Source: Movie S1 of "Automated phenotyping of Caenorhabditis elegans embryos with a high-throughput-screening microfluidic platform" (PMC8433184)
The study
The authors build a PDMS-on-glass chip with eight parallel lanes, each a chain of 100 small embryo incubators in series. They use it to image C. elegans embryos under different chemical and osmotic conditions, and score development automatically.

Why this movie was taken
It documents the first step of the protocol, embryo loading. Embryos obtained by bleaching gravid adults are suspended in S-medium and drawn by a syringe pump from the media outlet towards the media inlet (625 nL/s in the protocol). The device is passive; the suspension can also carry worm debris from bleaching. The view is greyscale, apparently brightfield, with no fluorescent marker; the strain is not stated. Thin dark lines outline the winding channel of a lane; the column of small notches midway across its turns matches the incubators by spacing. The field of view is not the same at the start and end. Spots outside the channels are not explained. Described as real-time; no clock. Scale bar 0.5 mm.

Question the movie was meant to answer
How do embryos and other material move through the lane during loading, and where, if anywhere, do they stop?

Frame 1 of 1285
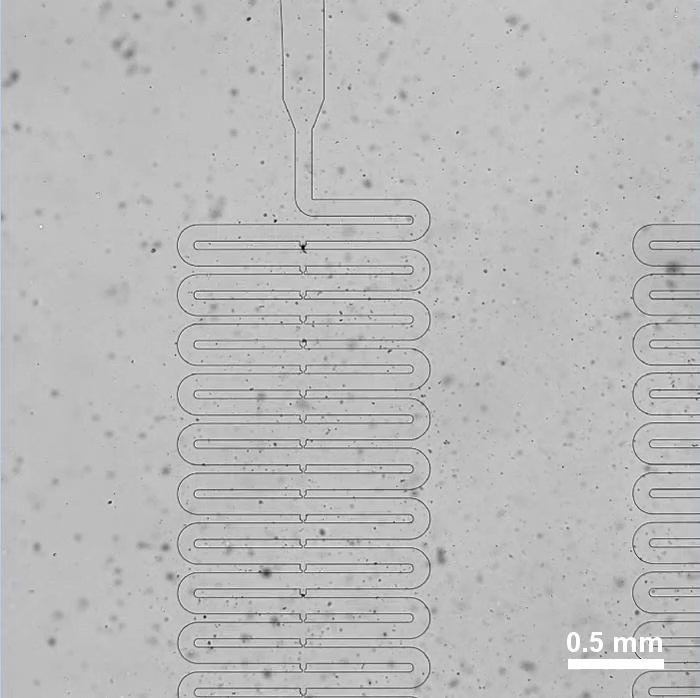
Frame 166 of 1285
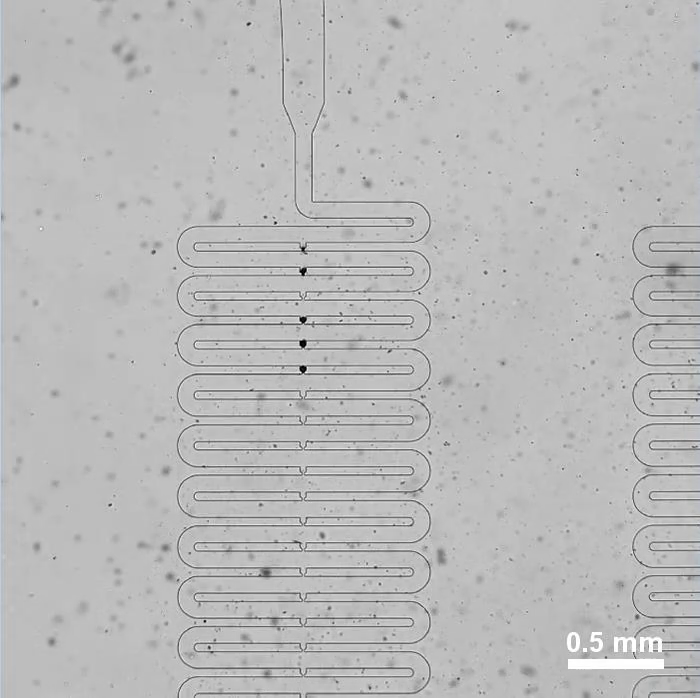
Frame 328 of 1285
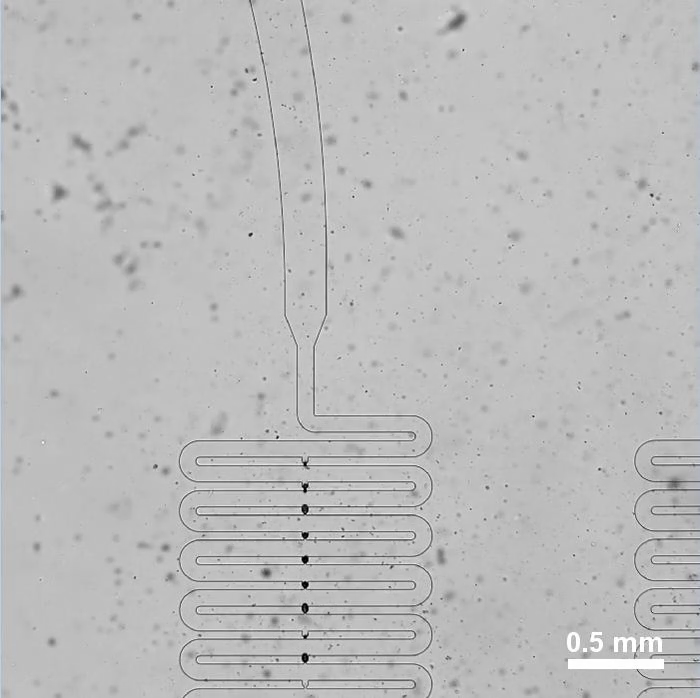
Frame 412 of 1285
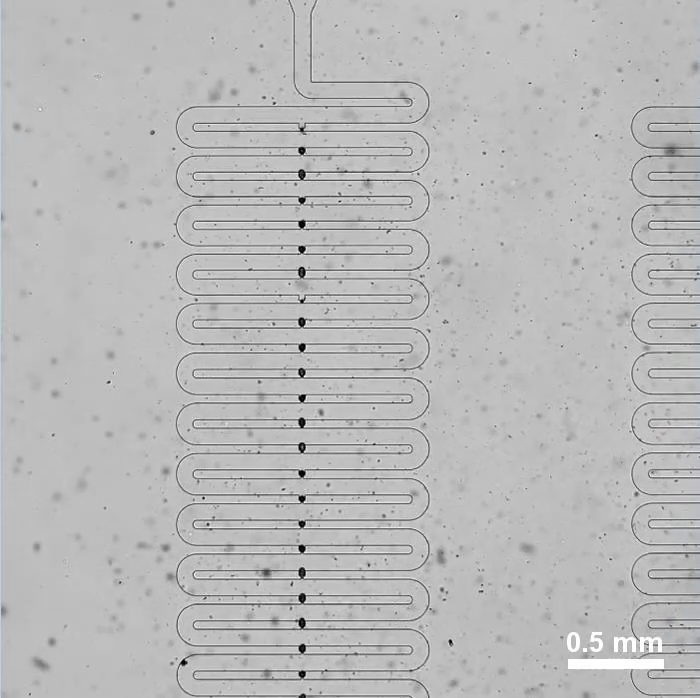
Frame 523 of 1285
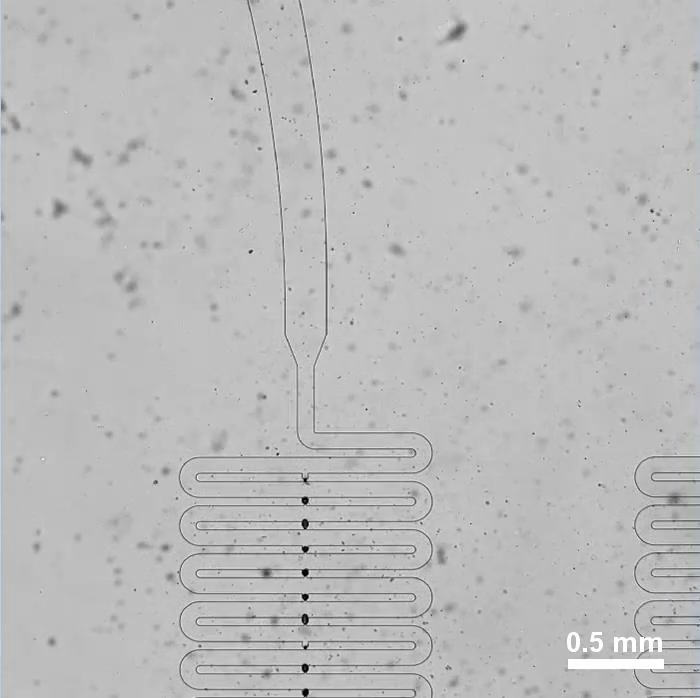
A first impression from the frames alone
Some captured bodies deform, squeeze through the neck and are lost, so the trap also sorts by stiffness. Seen: the body at site 2 slowly pinched into two lobes and had left by frame 388; the body at 11 stretched into the neck and was gone between 343 and 346; a pinched body at 22 was gone by 352 as a similar one appeared at 26 and was extruding by 355. Clear ovals stayed seated. If 22 and 26 are one object, it passed straight through a neck and lodged again downstream. Inference: the chain may retain firm eggs and shed soft ones. Bleach is reported to soften the eggshell (PMC7196560, cited in the earlier note), so escapees may be over-bleached eggs, but soft maternal tissue fits equally well. Slow creep at site 2 and rapid loss at 11 suggest different mechanical properties or different local pressure.

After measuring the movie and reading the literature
Soft bodies squeeze through embryo traps and leave
While worm embryos were being loaded into a chain of tiny traps, 2 of about 21 trapped bodies were squeezed into a dumbbell at the trap's narrow gap and were then gone, their places taken by ordinary embryos, but the movie cannot tell whether they were damaged eggs or worm debris.

The claim I keep is small: 2 of about 21 full bodies in sites 2-24 were pinched at the gate and then gone. What decides the biology could not be tested: no shell marker, no stiffness or pressure measurement, and no view of the moment of passage.

Each incubator is a pocket with a 10 µm gate; a seated egg blocks it and the next goes round the serpentine. At site 2 a dark irregular body arrived by frame 100. Dark pixels in the pocket fell from 33 to 14 and those beyond the gate rose from 0 to 18 by frame 385, with reversals on the way; the pocket was empty at 388. Sampled neighbours 4, 5 and 6 showed no trend once filled. At site 11 an ovoid with a light centre sat from 298 to 322, was two-lobed at 340-343 and gone at 346. A two-lobed body sat in 22 at 349 only; a rounded one in 26 at 352 was two-lobed at 355. All four pockets later held ordinary ovals, so no trap was lost for good.

Sites 11, 22 and 26 may show one travelling body. The pockets between were full and a blurred body was on its way at 346. A second streak in that frame, the skipped empty pocket 25 and darkness that rises 16% speak against it or fail to decide.

Not every protruding body leaves: an egg with a tail at 48 stayed from 601 to 664. In Movie S3 one of two debris pockets cleared within a frame and the other kept its debris for 145 frames. Early embryos there bulged slightly into the gate and later looked less so, and a non-hatching one was held throughout, at lower flow. Movie S2 cannot test loss.

Thus deformation with loss is seen in two bodies, or more if 22 and 26 are separate. That stiffness is the cause, that the bodies were eggs, and that bleach softened them are all untested. A hand estimate of 1-3 µN at the stated loading flow lies below published puncture forces for bleached eggs, about 7-17 µN, and above 0.5 µN for chitinase-treated eggs. The loads differ in kind, so this is only a hint towards debris or shell-less embryos.

The authors widened the gate against debris clogging, and the Fig. S1 legend says pressure keeps embryos in place. Soft particles passing smaller pores are known (PMC6395687). New here is only a filmed case in embryo traps. A permeability dye with counts of retained and shed bodies would settle it.

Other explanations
Identity rivals, about exclusive:
1) Debris or tissue only, about 45%. For: the paper reports debris in pockets; 1 of 2 debris pockets in S3 lost it. Against: the other kept it for 145 frames, small neck debris persisted at sites 1 and 8 through many frames of S1, and the body at 11 looked egg-like.
2) At least one compromised embryo, about 40%. For: ovoid with light centre at 11, 20-60% dead after bleaching in Fig. S6. Against: no marker, and dead-looking embryo 6 in S3 was held throughout (at a lower flow).
3) Ordinary eggs forced out by a pressure surge, about 10%. For: loading is pulsed, and early intact embryos in S3 bulge into the gate. Against: sampled neighbours did not deform.
4) Artefact, under 5%. Frames 346-355 are static and the strong change is confined to pockets.
Separate question: 22 and 26 are different bodies from 11, about 25%.
The first reader's rule, that the chain sheds soft eggs and keeps firm ones, is a subset of 2, about 12%.

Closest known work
Nearest opened: PMC6395687 (passages read), soft microgels larger than a pore pass by deformation and deswelling. Same: soft particle through a smaller gap. Differs: synthetic gels in model membranes.
PMC8433184 (source, passages read): gate widened against debris clogging; escape not described there.
PMC7196560 (passages read): bleach weakens the eggshell; indentation, not gate flow.
PMC4423638 (one passage read): trapping efficiency against pressure in the parent device.
PMC9943735 (passages read): 20 µm section made narrower than the egg to prevent escape.
PMC10538085 (search summary only, not opened): modelling of cell trapping and transit.
Left as new: a filmed case of 2 of about 21 worm-suspension bodies leaving embryo traps this way, with possible re-capture downstream.

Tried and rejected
Entry-bend registration alone slipped by whole pockets. Dark-blob areas were contaminated by walls. A survey with pitch 24.55 px gave false losses beyond site 12; pitch 24.9 px removed them. Flags at 7 and 8 were checked by eye: 7 kept its egg; at 8 frames 517 and 523 were misregistered, and its small neck debris was replaced by an egg by 700, a change not counted as a full-body loss. Site 48 kept an egg with a tail. High site 2 values at 961-982 (30-46 px below the wall) were not checked by eye and may be slips; frames after 720 were not surveyed for loss. Gate texture in S3 failed because wall finding was unreliable. Integrated darkness does not decide identity.

